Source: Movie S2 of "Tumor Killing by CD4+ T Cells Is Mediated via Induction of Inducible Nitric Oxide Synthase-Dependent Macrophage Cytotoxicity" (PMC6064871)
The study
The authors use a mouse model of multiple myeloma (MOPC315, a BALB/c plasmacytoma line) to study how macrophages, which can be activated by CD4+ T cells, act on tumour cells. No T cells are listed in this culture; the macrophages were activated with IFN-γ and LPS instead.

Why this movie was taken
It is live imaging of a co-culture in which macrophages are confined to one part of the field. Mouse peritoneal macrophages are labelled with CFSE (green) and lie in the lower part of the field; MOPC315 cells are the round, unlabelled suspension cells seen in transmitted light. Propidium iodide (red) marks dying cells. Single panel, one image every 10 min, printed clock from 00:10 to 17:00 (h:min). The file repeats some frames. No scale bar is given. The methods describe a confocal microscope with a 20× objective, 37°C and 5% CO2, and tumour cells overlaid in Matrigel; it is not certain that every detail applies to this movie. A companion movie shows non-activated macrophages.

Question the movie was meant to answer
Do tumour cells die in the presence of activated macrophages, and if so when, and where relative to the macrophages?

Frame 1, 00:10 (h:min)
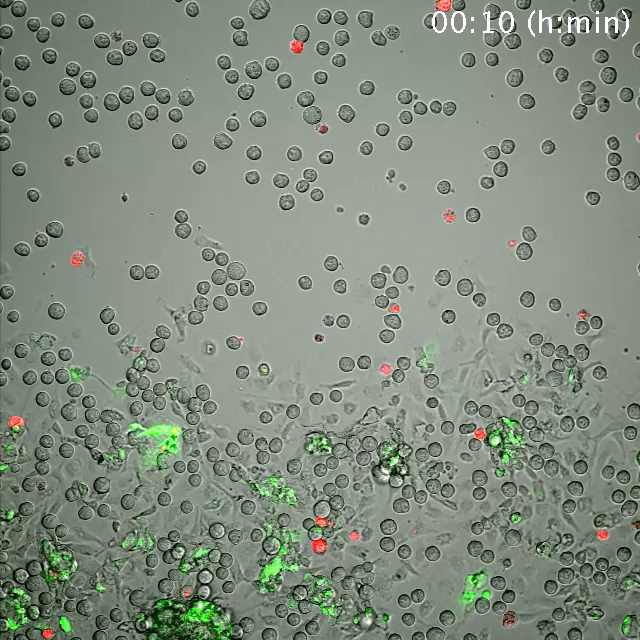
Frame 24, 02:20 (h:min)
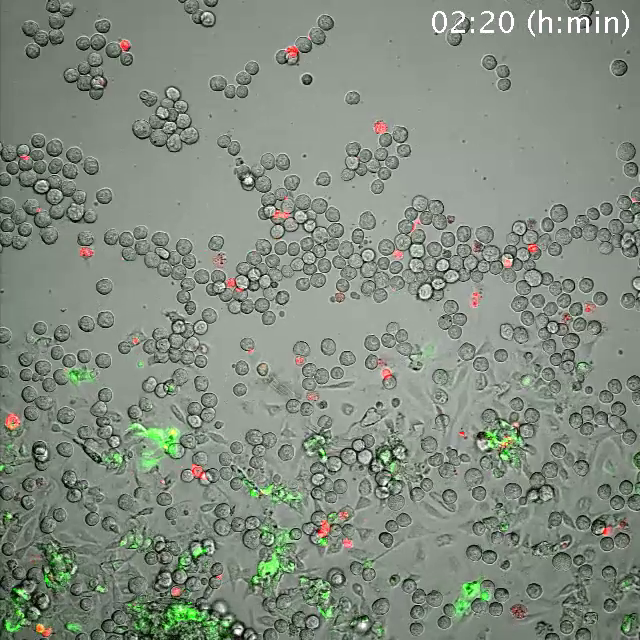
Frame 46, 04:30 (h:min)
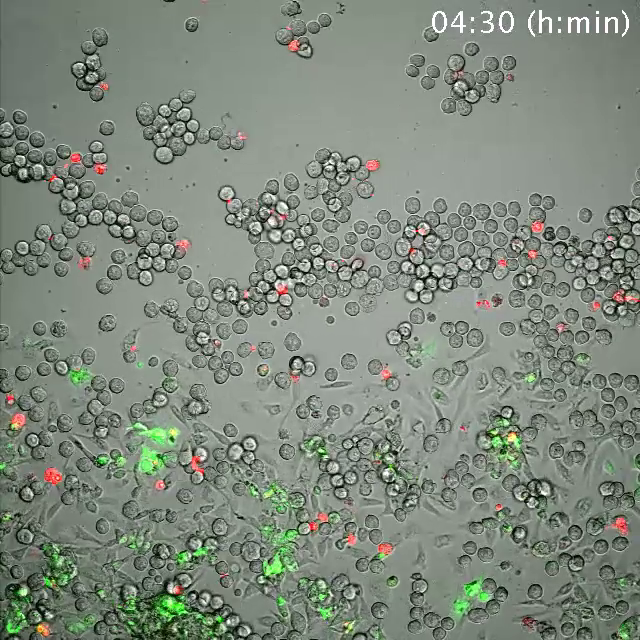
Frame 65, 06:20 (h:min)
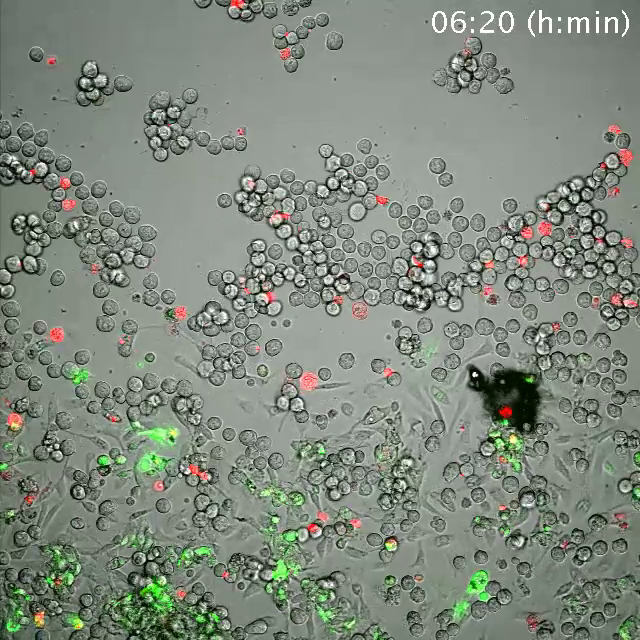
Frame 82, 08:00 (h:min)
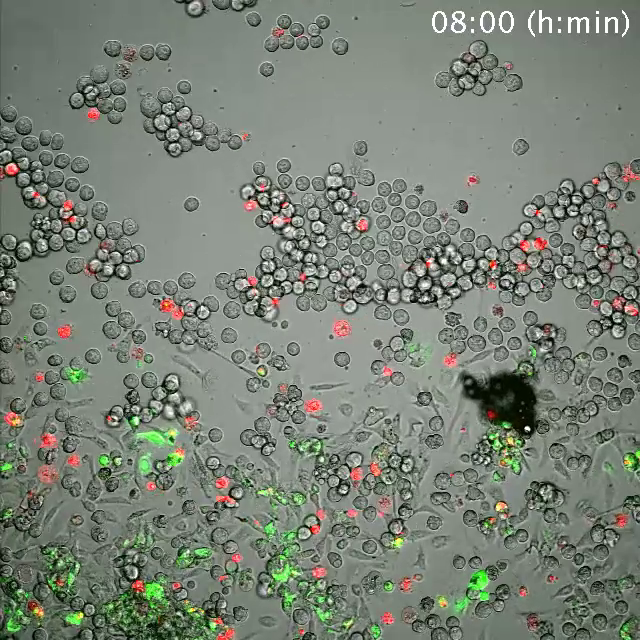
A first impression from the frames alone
The densest macrophage clump becomes dye-positive while isolated bright macrophages do not. The big clump carries almost only CFSE at the start, shows mixed signal by about 09:00 and is heavily propidium-iodide-positive by 13:00-17:00. A very bright isolated CFSE cell rounds up over the same hours yet shows little dye. The frames show this contrast. One inference is density-dependent self-injury: crowded activated macrophages would receive the highest local dose of their own nitric oxide or TNF, or compete for glucose and oxygen. Tumour corpses trapped in the clump are the main alternative. If real, killing costs the effectors most where they are packed together.

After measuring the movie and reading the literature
Macrophage clump takes up death dye, not uniquely
One large clump of activated macrophages fills with death dye from about eight hours, but about half of the small isolated labelled patches do so too, so this one movie does not establish that crowding kills macrophages.

The movie asks whether activated macrophages kill myeloma cells, and where. The first reader saw the largest macrophage clump turn positive for propidium iodide while isolated bright macrophages stayed clean, and proposed that crowded killers injure themselves. The tests this needs (tumour label, z-stacks, macrophages alone at graded density, iNOS or TNF blockade) do not exist here, so cell identity and cause stay untested.

The first half is real for the one clump present. Its core has no red through 06:20 and is about one third red by 17:00, with overlap on CFSE about twice the displaced-red null. CFSE bleed alone cannot explain a clump that is green and red-free for six hours.

The second half fails as written. Of 16 isolated starting patches, 8 become red over at least a fifth of their area, 10 carry red on at least 40% of their green, and 5 stay below 0.10 (threshold 50). The clump ranks 6th of 27. The cited bright cell does round up and stay mostly green, but its labelled neighbour acquires a red core.

Whether crowding matters is not established. At thresholds 50 and 80 neither patch size nor local density predicts late red. At threshold 35 density does so weakly (rho 0.35, p=0.048; with overlap 0.38, p=0.029; uncorrected; 0.33, p=0.062 after adjusting late red for depth). Tiles and pixel bins show no relation. Against my reading, the clump is in the top 3% of same-size boxes for red, and its raw overlap, 0.83, is above the 0.45 elsewhere, though the excess over each null is similar.

The plainest account is that tumour cells die throughout the zone and their remains stick to, lie over or are eaten by macrophages, with some macrophage death mixed in. Early clump red is discrete bodies at its rim; 38-79% of late core red lacks green, depending on threshold. That these are tumour corpses is inference. Peritoneal macrophages do engulf apoptotic cancer cells (PMC7072562). In the non-activated movie hardly any red gathers on CFSE cells, but it has no such clump.

All five figures of the source paper were opened. None measures macrophage death; Figure 5A,B shows tumour cells around activated macrophages. Nitric-oxide-dependent death of the macrophages themselves is known under infection (PMC3085516). What is left as new is an untested crowding effect in one clump, which I rate unlikely (0.12).

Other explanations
1. Density-dependent self-injury (about 12%). For: clump in the top 3% of same-size boxes; density vs late red rho 0.35, p=0.048 and vs overlap 0.38, p=0.029 at threshold 35, uncorrected. Against: no relation at thresholds 50 and 80, depth-adjusted p=0.062 even at 35; clump only 6th of 27; no tile or pixel-bin relation. Mechanism untested.
2. Macrophage death without density dependence as the main source (about 16%). For: compact CFSE/PI double-positive bodies across the zone; hardly any in S1. Against: engulfed corpses look the same; many spread unlabelled adherent cells exclude dye at 17:00 (by eye, not counted).
3. Optical or display artefact alone (about 7%): thickness, edge crop, chroma blur, bleed. For: block edges. Against: strong CFSE with no red to 06:20.

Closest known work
PMC3085516 (opened in passages), the nearest opened: IFN-gamma-activated, mycobacteria-infected mouse macrophages die by NO-dependent apoptosis (about 90% annexin V positive, 25% with NO blocked); uninfected IFN-gamma-treated cells did not bind annexin V. Same: NO can kill its producers. Differs: infection, bone-marrow cells, no density test. It cites Albina 1993, 'Nitric oxide-mediated apoptosis in murine peritoneal macrophages' (title only, not opened).
PMC7072562 (opened in passages): peritoneal and bone-marrow macrophages engulf apoptotic prostate cancer cells with similar efficiency. Supports corpse uptake; differs in tumour type, and engulfment was read by flow imaging.
PMC6064871 (opened): same experiment, tumour killing only.
PMC5319838 (abstract only): serial death of infected human macrophages.
Left as new: only an untested crowding effect, seen in one clump. Seven keyword searches found no density test in tumour co-culture.

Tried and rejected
Overlap as proof of macrophage death: rejected; uptake, overlay and chroma blur give the same. Clump vs one chosen cell as a density test: rejected as selection; its labelled neighbour reddens. A firm 'no density effect': also rejected after a check, because threshold 35 gives a weak positive trend while 50 and 80 do not; I now say not established. CFSE bleed alone: rejected, green and red-free to 06:20. S1 as density control: rejected, no clump and no activation. Depth as confounder: the y vs late red rho of 0.43 (p=0.025) is uncorrected and does not create or fully remove the trends.

